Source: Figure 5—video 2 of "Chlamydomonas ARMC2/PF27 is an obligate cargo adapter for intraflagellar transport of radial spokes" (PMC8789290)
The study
The authors use live TIRF imaging of the green alga Chlamydomonas reinhardtii to study ARMC2, an armadillo repeat protein, and how proteins are carried in flagella by IFT, the motor-driven traffic along the flagellum.

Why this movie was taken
It belongs to experiments on cells with flagella of unequal length. A pf27 mutant cell expressing ARMC2-3xTAG (NeonGreen-3xHA-6xHis) was kept for 1 h in cycloheximide (CHX, blocks protein synthesis), sheared to remove one flagellum, and left to regrow it in CHX. Top left: bright-field, which loops repeatedly. Top right: TIRF, greyscale, bright = ARMC2-3xTAG. S = short flagellum, L = long flagellum. Bottom: the corresponding kymogram, a still image plotting signal position along each flagellum against time (time presumably runs horizontally). Recorded at 10 fps; the printed timer is in seconds, 0.0 to 24.4. No scale bar in the movie.

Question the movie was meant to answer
With protein synthesis blocked, how does ARMC2-3xTAG behave in the short and in the long flagellum of the same cell?

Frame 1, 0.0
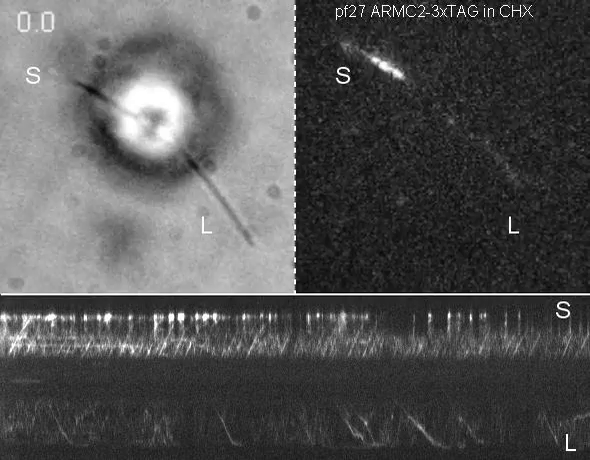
This biflagellate alga builds and maintains each flagellum from the tip. Kinesin-2 drives IFT trains outward beneath the membrane, trains turn around at the tip, and dynein brings them back. ARMC2 is the product of PF27; other work links it to radial spokes, the axonemal complexes that pf27 flagella largely lack, so it is probably an adapter coupling spoke precursors to IFT. The tagged protein replaces the missing one here. With translation blocked, the regrowing flagellum must draw on proteins already made, so the experiment asks whether the cell shares its remaining ARMC2 equally between flagella or sends it preferentially to the growing one.

At the start the cell has one stubby and one much longer flagellum, and ARMC2 is strongly biased to the short one, brightest in its half nearer the cell and weaker toward the tip. The long flagellum is barely above background, although TIRF also depends on how closely each lies against the glass. The kymogram comes from the same recording but is longer: it starts about 2 s before this clip and spans about 59 s. It supports a transport difference: closely spaced base-to-tip tracks fill the short flagellum, while only a few isolated ones run down the long one. These slanted tracks fit directed anterograde IFT rather than diffusion. Horizontal streaks in the short flagellum suggest that some ARMC2 also stays put. Bright signals at the short tip suggest ARMC2 arrives and dwells there, though brief flagellar movement could contribute.

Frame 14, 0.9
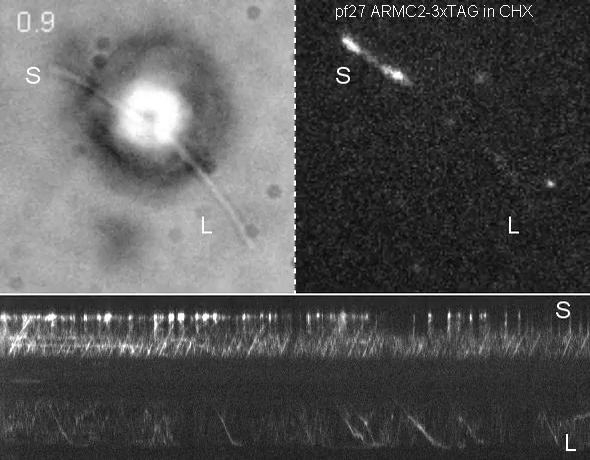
The regrowing flagellum keeps its large share of ARMC2 through this first second and moves some of it outward, while the long one gains no clear cargo. A group of ARMC2 beads just past the middle of the short flagellum at 0.1 s advances to near the tip by 0.9 s, covering almost a third of its visible length, and a second bead near the base steps outward from 0.4 s. Steady one-way movement by both fits loaded anterograde IFT trains. The tip itself, however, brightens abruptly at 0.2-0.3 s, before these beads get there. In Chlamydomonas, anterograde IFT runs at roughly 2 µm/s (PMC7652414), so trains would probably not have filled the whole distal stretch that quickly; the tip more likely swung closer to the glass, as the kymogram's vertical distal streaks also suggest. By 0.9 s, with signal concentrated near the tip and near the base, both arrival and movement probably contribute.

The long flagellum shows only faint, flickering ARMC2, with no train that can be followed along it. The bright spot at 0.9 s lies well off its axis, about a third of the flagellum's visible length to the side, so it is probably a particle outside the cell rather than a delivery.

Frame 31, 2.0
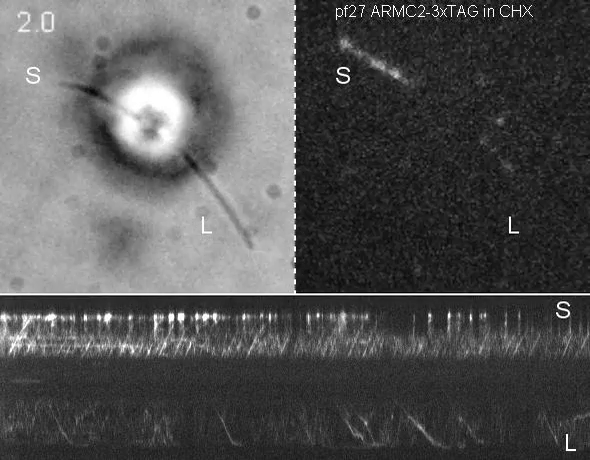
The regrowing flagellum still holds most of the visible ARMC2, but the distribution along it keeps shifting. The bright tip seen at 0.9 s dims by about 1.4-1.6 s, recovers at 1.8 s and fades again by 2.0 s, leaving a weaker, more even row of beads. A rise and fall this quick fits small changes in the tip's distance from the glass better than stable unloading of ARMC2 there, though departing cargo and bleaching could also contribute. The change in flagellar contrast in bright-field cannot settle this, because that clip loops separately.

The long flagellum carries weak ARMC2 spots along its length at 1.3 and 1.5 s, but they do not advance toward its tip, so I would not call them an anterograde train. The clearest one instead appears nearer the cell in uneven steps between 1.3 and 1.9 s. If it is one spot, ARMC2 diffusing within the flagellum is a likelier reading than a train moving at constant speed, although a retrograde run cannot be excluded over so few frames. No outward delivery is visible here, and the kymogram shows no clear outward track in this flagellum at this time.

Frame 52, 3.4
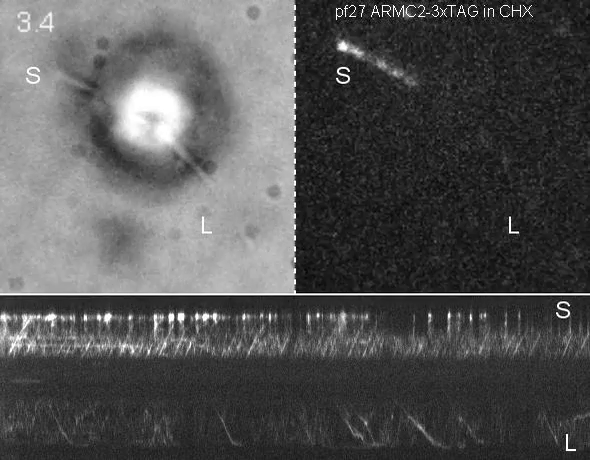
The long flagellum now takes in a loaded IFT train. A compact ARMC2 spot near its base at 3.0 s lies steadily further out at 3.2 and 3.3 s, moving along the flagellar axis by about a fifth of its visible length in 0.3 s. The kymogram shows the same outward track starting at this time. One-way movement in even steps fits anterograde IFT, so the non-growing flagellum still admits ARMC2. The brighter spot beside the long flagellum stays put until 2.6 s and lies off its axis, unlike IFT cargo. The flagellum's apparent shortening at 3.4 s is a bright-field focus change, not resorption.

The regrowing flagellum holds a longer-lived concentration of ARMC2 at its tip. The tip signal strengthens from about 2.5 s, peaks near 3.2 s and is still the brightest point at 3.4 s. Persistence for most of a second makes a real tip pool more plausible than the earlier flickers did: trains already in the distal part could have arrived, with ARMC2 lingering while trains remodel and cargo is released. Movement still contributes, since the stretch just behind the tip also brightens by 3.2 s and fades by 3.4 s. Beads along the shaft fit continued supply, although individual trains cannot be followed here.

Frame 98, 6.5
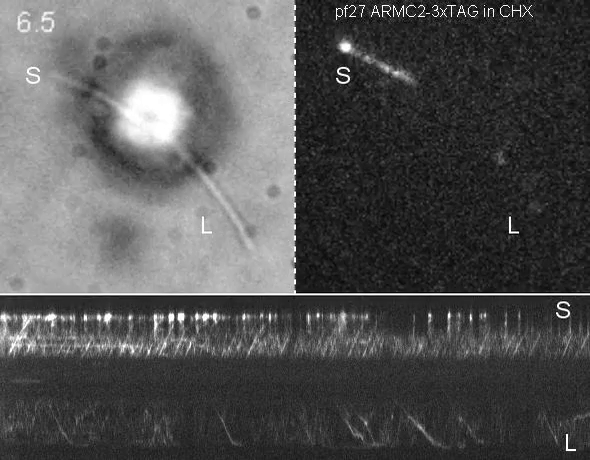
The long flagellum receives a clear ARMC2 delivery. The spot that entered at 3.0 s runs outward along the axis, from under halfway at 3.6 s to near the tip by 5.0 s, and the kymogram shows the same track, so this is one loaded anterograde IFT train. A weaker signal then stays at the tip until 6.5 s, as expected if ARMC2 dwells there. From 5.3 s another spot shifts unevenly toward the cell, from beyond the middle to about a third of the way out at 5.9-6.2 s. In other work retrograde IFT is faster than anterograde (about 3.6 against 2.1 µm/s, PMC7652414); this slower, halting shift fits ARMC2 diffusing after release, though its origin is not visible.

The short flagellum keeps more ARMC2 in transit. A bead near its base steps outward from 4.5 to 4.9 s, probably a loaded train. The tip fades by 3.8 s, partly returns at 4.2-4.4 s, is weak at 4.6-4.9 s and flares at 5.0 and 5.4 s. From 5.6 to 6.3 s the distal half dims while a bead about a quarter of the way out remains; by 6.4-6.5 s the tip is intense again. Losing and regaining it this fast is implausible for IFT; the distal part probably swung away from the glass and back. A tip pool may therefore persist while out of view.

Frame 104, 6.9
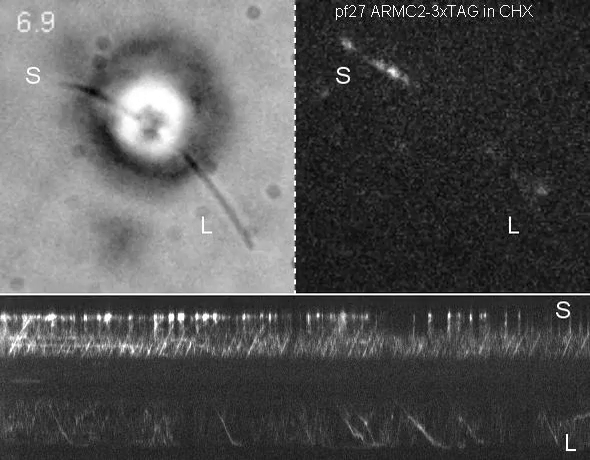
The regrowing flagellum is still taking in ARMC2, and one delivery can now be followed, at least briefly. A bright bead near its base at 6.6 s moves a little toward the tip in each of the next frames to 6.9 s, covering roughly an eighth of the visible flagellum. Steady one-way movement in small steps fits an ARMC2-loaded anterograde IFT train better than diffusion, and it gives direct support for the kymogram's slanted tracks.

The tip behaves differently. Its bright ARMC2 signal lasts to 6.6 s, then drops sharply by 6.7 s while the proximal bead stays bright. Bleaching is therefore unlikely, and the distal part probably lifted from the glass, though retrograde departure of some cargo cannot be excluded.

The long flagellum keeps a faint ARMC2 signal at its tip to about 6.8 s, probably the last of the earlier delivery. A faint spot nearer the cell sits still at 6.6-6.7 s and is closer to the base at 6.9 s, an uneven shift that continues the apparent diffusion. The brighter distal spot at 6.9 s lies clearly beside the flagellum, not in it. No new delivery enters here.

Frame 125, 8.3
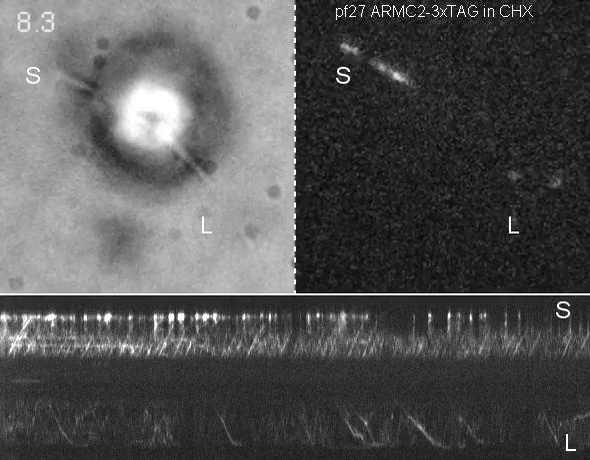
The regrowing flagellum moves one load outward and holds another in place. The bead followed to 6.9 s lies closer to the tip at 7.1 s, in line with its earlier steps, then merges into the row of beads. From 7.4 to 8.3 s a separate bright bead stands about a quarter of the way out and does not advance. A train at the earlier pace would have crossed over a third of the visible flagellum in that time, so this is probably ARMC2 held at a fixed site, perhaps on the axoneme or in paused trains, rather than a new load under way.

The tip brightens abruptly between 7.6 and 7.8 s, stays bright at 8.0 s and is weaker by 8.3 s. The tracked bead would probably have needed until about 8 s to get there, so renewed contact of an ARMC2-loaded tip with the glass fits better than that single delivery.

The long flagellum loses the faint ARMC2 at its tip by about 7.4 s. Spots on its axis wander in its proximal part: one near the base at 7.0 s is about a third of the way out at 7.4 s and back near the base at 7.6 s. Movement in both directions without steady progress fits diffusion, not IFT. The brighter spot beside the flagellum stays put until 7.9 s, unlike IFT cargo.

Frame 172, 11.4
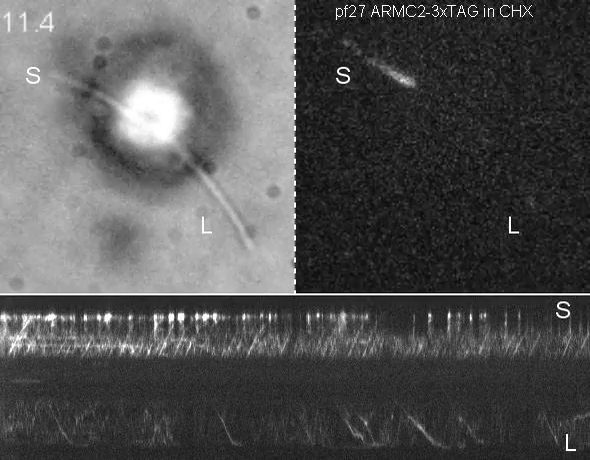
The regrowing flagellum keeps drawing on the cell's existing ARMC2, but much of what shines near its base is not travelling. The bright bead at 9.3, 9.9 and 10.3 s keeps returning to the same place, about a quarter of the way out, in almost every frame from 9.2 to 10.9 s, so ARMC2 is probably held there, perhaps on the axoneme or in paused trains. Short outward runs at 8.9-9.2 and 10.0-10.2 s lead from the base up to this site, so new trains probably still enter. By 11.2-11.4 s a brighter stretch nearer the cell marks a further load.

The tip is intensely bright at 8.8 s, weak from 9.3 to 10.4 s, bright again at 10.9-11.0 s and weak at 11.4 s. Its recovery rules out bleaching as the sole cause; a flexing tip that retains ARMC2 remains likely, with arrivals and departures superimposed.

The long flagellum may receive a faint ARMC2 load: a weak signal appears about a quarter of the way out at 10.2 s and progressively further out to 11.3 s, where a spot then sits near the tip. Its pace matches anterograde IFT, but it is barely above background, so I would call it only a possible delivery. The 9.3 s spot lies off the flagellum.

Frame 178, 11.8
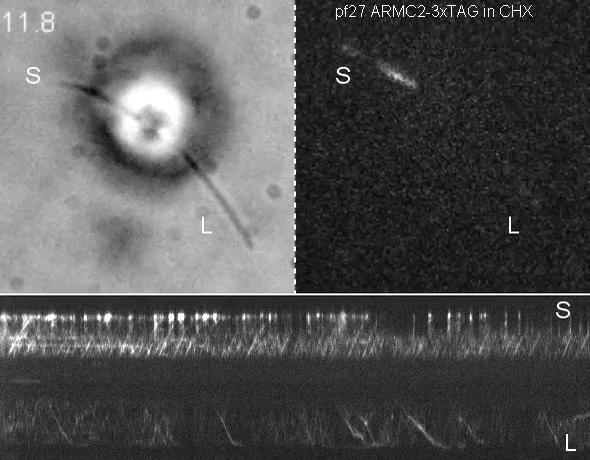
The regrowing flagellum continues to hold ARMC2 in its proximal half, but no train clearly advances in this half second. The bright stretch near the base at 11.4 s gives way at 11.5 s to a compact bead slightly closer to the tip. That bead then stays put to 11.8 s, about a quarter of the way out, where ARMC2 had already lingered before, and it dims at the end. The single jump is larger than a train's step, so the load near the base more likely dimmed while ARMC2 at the fixed site became the brightest point. Retention on the axoneme or in a paused train could hold it there; the frames do not distinguish these.

The tip stays weak throughout, so no arrival or accumulation is visible there. The long flagellum shows a faint ARMC2 spot close to its tip that keeps its position from 11.4 to 11.8 s, dimming at the end. It lies on the flagellar axis where the faint run ending at 11.3 s would have delivered it, so ARMC2 may be dwelling at the tip, but that run was too weak to be sure. The bias toward the regrowing flagellum persists. The flagella's contrast reversal in bright-field is defocus, not a structural change.

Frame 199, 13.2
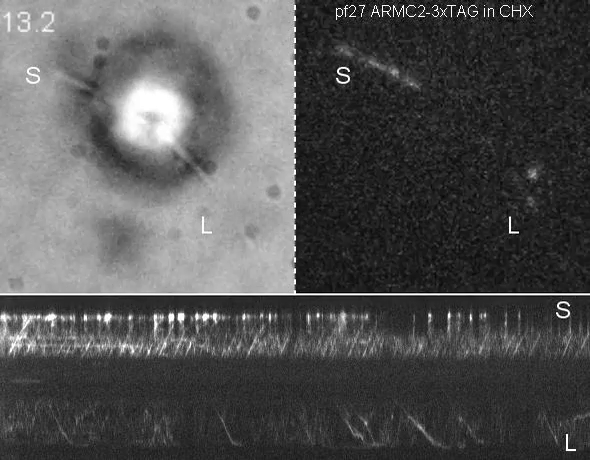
The regrowing flagellum keeps its ARMC2 supply running, and loads near its base now clearly move. A bead steps outward from 12.0 to 12.2 s. Another appears at the base at 12.6 s and advances in every frame to 13.1 s, crossing about a quarter of the visible flagellum in half a second, slightly faster than the train followed at 6.6-6.9 s. These are probably two loaded anterograde IFT trains, distinct from the ARMC2 that stays put about a quarter of the way out. The tip brightens only weakly here, without lasting accumulation.

The long flagellum shows ARMC2 spots on its axis that do not move like a train. One seen beyond the middle at 12.3 s is matched by one in the proximal part at 12.5 s, which then creeps outward to 13.0 s at about half train speed; such uneven movement in both directions fits diffusion better than a delivery. Of the distal pair at 12.9 and 13.2 s, one lies on the flagellum close to the tip, where ARMC2 may still dwell, and the other lies about a fifth of the flagellum's visible length to the side and does not move, so it is probably a particle stuck to the glass.

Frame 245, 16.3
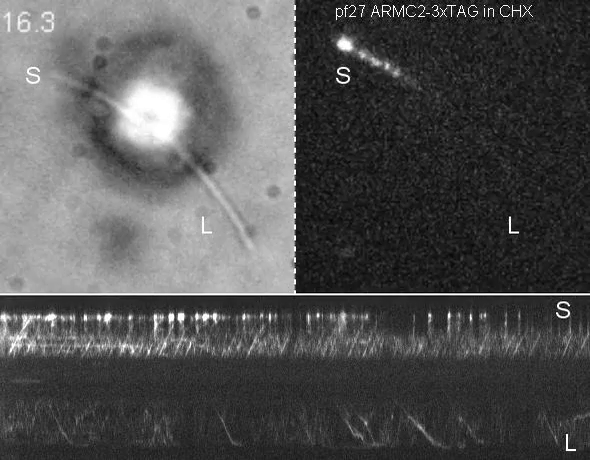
The regrowing flagellum sends one loaded IFT train most of the way to its tip. A bead near its base at 13.9 s moves out in nearly every frame, is about halfway at 14.8 s and nearly three-quarters out at 15.2 s, at a pace close to that of the train followed at 6.6-6.9 s. A second bead starts outward from about a quarter of the way at 15.7 s and is near the middle by 16.2 s. The tip, however, is already intense by 14.9-15.0 s, when the first bead is still only just past the middle; it is almost dark at 15.5 s and intense again from 15.8 to 16.3 s. Arrivals may add ARMC2 to a tip pool, but its swings do not follow them, so movement relative to the glass remains the likelier cause. At 13.4 s the whole distal half brightens within one frame while a long stretch of the other flagellum also lights up faintly, which suggests the cell itself shifted.

The long flagellum carries ARMC2 spots on its axis to 15.2 s, but they appear at changing positions in both directions, fitting diffusion rather than a delivery; the brightest spot stays fixed beside the flagellum. They are largely lost after 15.3 s.

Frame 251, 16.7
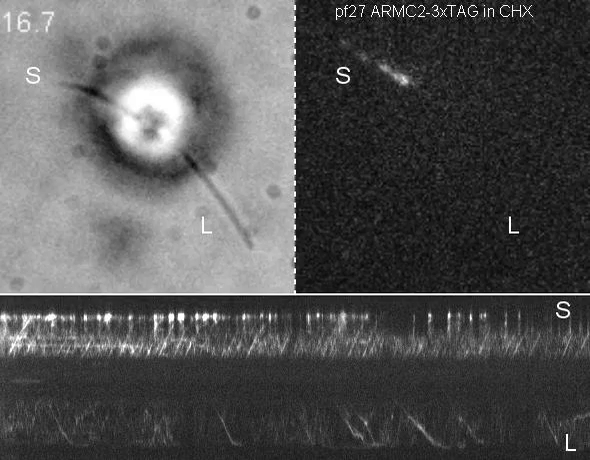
The regrowing flagellum probably rocks tip-up and base-down here while ARMC2 keeps entering. The tip, intense at 16.3 s, dims by 16.4 s and is barely visible by 16.5 s, while signal near the cell returns and dominates at 16.6-16.7 s. Retrograde IFT is an unlikely cause: dynein could not plausibly carry a whole tip pool nearly the full flagellar length in 0.3-0.4 s, and no bright signal is seen travelling inward. The opposite changes at the two ends favour the tilt explanation offered at 16.3 s, so that intense tip is weak evidence for fresh delivery, and its loss does not show unloading.

A bead near the base shifts slightly outward from 16.5 to 16.7 s, at about the pace of the train followed at 6.6-6.9 s. It is probably another loaded anterograde train, although changing contact with the glass makes such small steps uncertain.

The long flagellum shows no ARMC2 train, so the bias holds.

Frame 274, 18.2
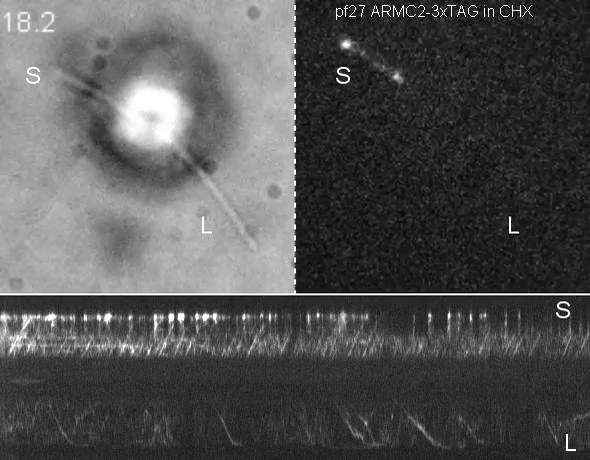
The regrowing flagellum probably kept a pool of ARMC2 at its tip while that tip was out of view, and loading at the base continues. The tip, still faint at 16.9 s, reappears by 17.2 s, is intense at 17.7 s, and remains bright, though fluctuating, to 18.2 s. The bead near the base at 16.7 s keeps moving outward in every frame to 17.2 s, at the pace expected for anterograde IFT. At the pace of the 6.6-6.9 s train, it would reach the tip only around 18.5 s, too late to cause this brightening. Return of the tip toward the glass is likelier, although earlier trains may have added cargo.

From 17.6 to 18.2 s a bead stands about a quarter of the way out without advancing, where ARMC2 had lingered earlier, so it is probably retained there rather than freshly loaded. Tip and proximal site are now bright together with weaker signal between, so simple end-to-end rocking cannot explain the whole pattern; local ARMC2 amounts probably matter too.

The long flagellum shows no followable ARMC2 train, so the bias persists.

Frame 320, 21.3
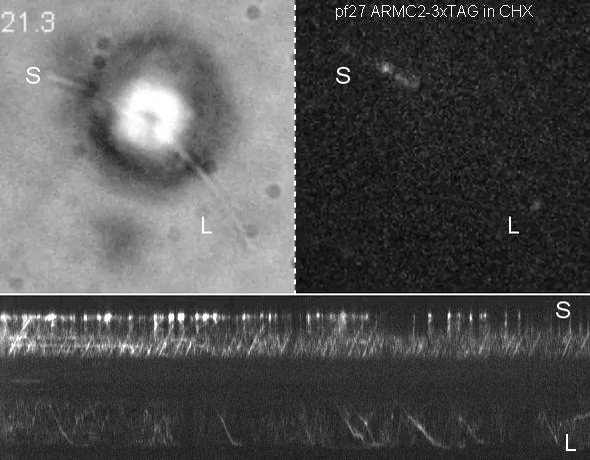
The long flagellum receives another clear ARMC2 delivery, as it did at 3.0-5.1 s, probably one loaded anterograde IFT train. A compact spot in its proximal half at 19.9-20.3 s is nearer the tip at 20.7 s and close to it by 21.2-21.3 s, crossing almost half of the stretch visible in TIRF each second. Its path follows the flagellar axis, and the kymogram shows the same track. The speed is close to that of the short-flagellum beads, which favours motor transport over a drifting particle. The spot dims somewhat at the distal end, where it has all but stopped; unloading is not visible. ARMC2 thus still enters the non-growing flagellum, but rarely: this is only the second clear delivery.

The regrowing flagellum retains more ARMC2, though its signal weakens overall. Tip and proximal beads are strong at 18.7 s and the tip flares again at 19.4 s; both fluctuate through 20.3 s, and by 21.3 s the tip is almost dark. Tilting, bleaching and lower supply remain possible causes. The ARMC2 held about a quarter of the way out, so steady earlier, becomes hard to distinguish after about 18.5 s.

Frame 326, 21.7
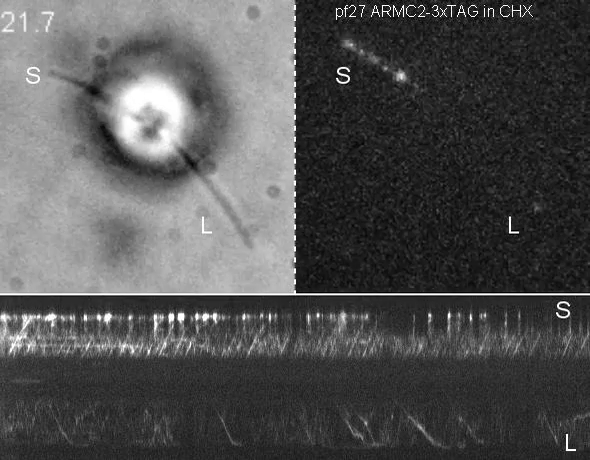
The regrowing flagellum probably still held ARMC2 in its dim distal half at 21.3 s, with that half lifted from the glass. Signal stays confined to the half nearer the cell until 21.5 s, then a beaded row reaches the tip by 21.6 s and sharpens by 21.7 s. Trains could not refill that length in about 0.1 s, and bleaching cannot reverse this way, so neither bleaching nor falling supply need explain the earlier dimming. The bright bead nearer the base at 21.7 s is too far from the earlier one to be retrograde cargo, and is probably another loaded train.

The long flagellum's delivery has almost stopped. Its ARMC2 spot flickers in place from 21.3 to 21.7 s, although its earlier pace should have carried it about a fifth of the TIRF-visible length further. It sits close to the tip, where the 3.0-5.1 s delivery also halted, so the train has probably arrived and is dwelling there, as some kymogram tracks flatten distally. Release is not visible.

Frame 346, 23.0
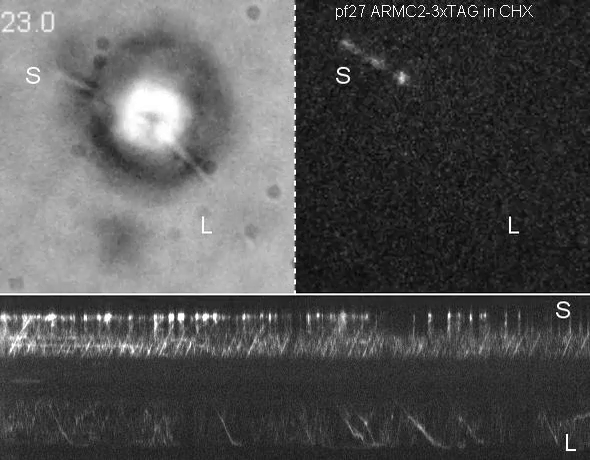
The regrowing flagellum keeps taking in ARMC2, and another probable loaded train starts outward. A compact bead near its base at 22.8 s lies about a tenth of the visible flagellum closer to the tip at 23.0 s, the pace of the train followed at 6.6-6.9 s. The bead seen at 21.7 s also shifts outward to about a third of the way at 22.0 s, then cannot be followed as the row dims. The tip flares at 22.3-22.4 s, weakens, brightens again at 22.8 s and fades by 23.0 s. These swings are too quick for repeated filling and emptying by IFT, so a tip pool moving relative to the glass remains the likelier cause.

The long flagellum's delivery ends abruptly. Its ARMC2 spot keeps its place at the tip, only a little dimmer, to 22.1 s, and is gone by 22.3 s, after dwelling for about a second. No inward run is visible. In a companion recording the authors describe ARMC2 dwelling at the tip and returning by diffusion, so release and dispersal would fit, but so would bleaching of a few molecules, lift-off or unseen retrograde departure. No new train replaces it.

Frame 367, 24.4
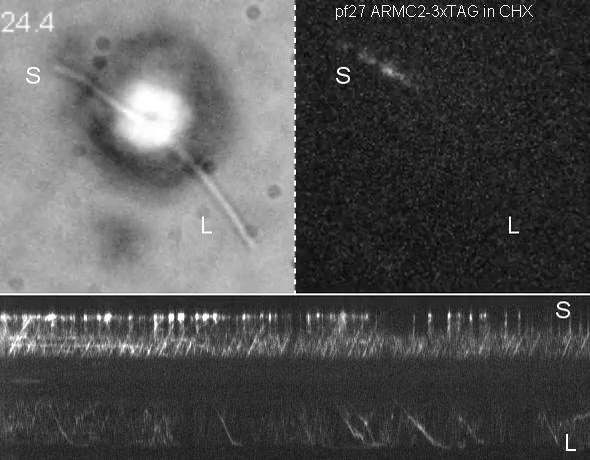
The regrowing flagellum is still being supplied with ARMC2 as the recording ends, and the train of 22.8 s is now well supported. Its bead moves outward again from 23.0 to 23.2 and 23.5 s, making about a third of the visible flagellum in 0.7 s, at close to the pace of the 6.6-6.9 s train. It is about halfway at 23.6 s, and a bead still further out at 24.0-24.2 s, though slightly behind that pace, is probably the same train. New signal near the base at 23.9-24.1 s is probably the next load. The tip flares at 24.1 s and is weak by 24.4 s; this train has not reached it by then, so tip movement relative to the glass remains the likelier cause.

The long flagellum shows only faint ARMC2 flicker and no delivery. With translation blocked, this cell thus sends most visible ARMC2 to its growing flagellum. Greater loading onto trains there is the probable reason, as known for tubulin, which is targeted selectively to the growing flagellum of such cells and carried in larger amounts per train during growth (PMC4519115), but train number is not measured here.

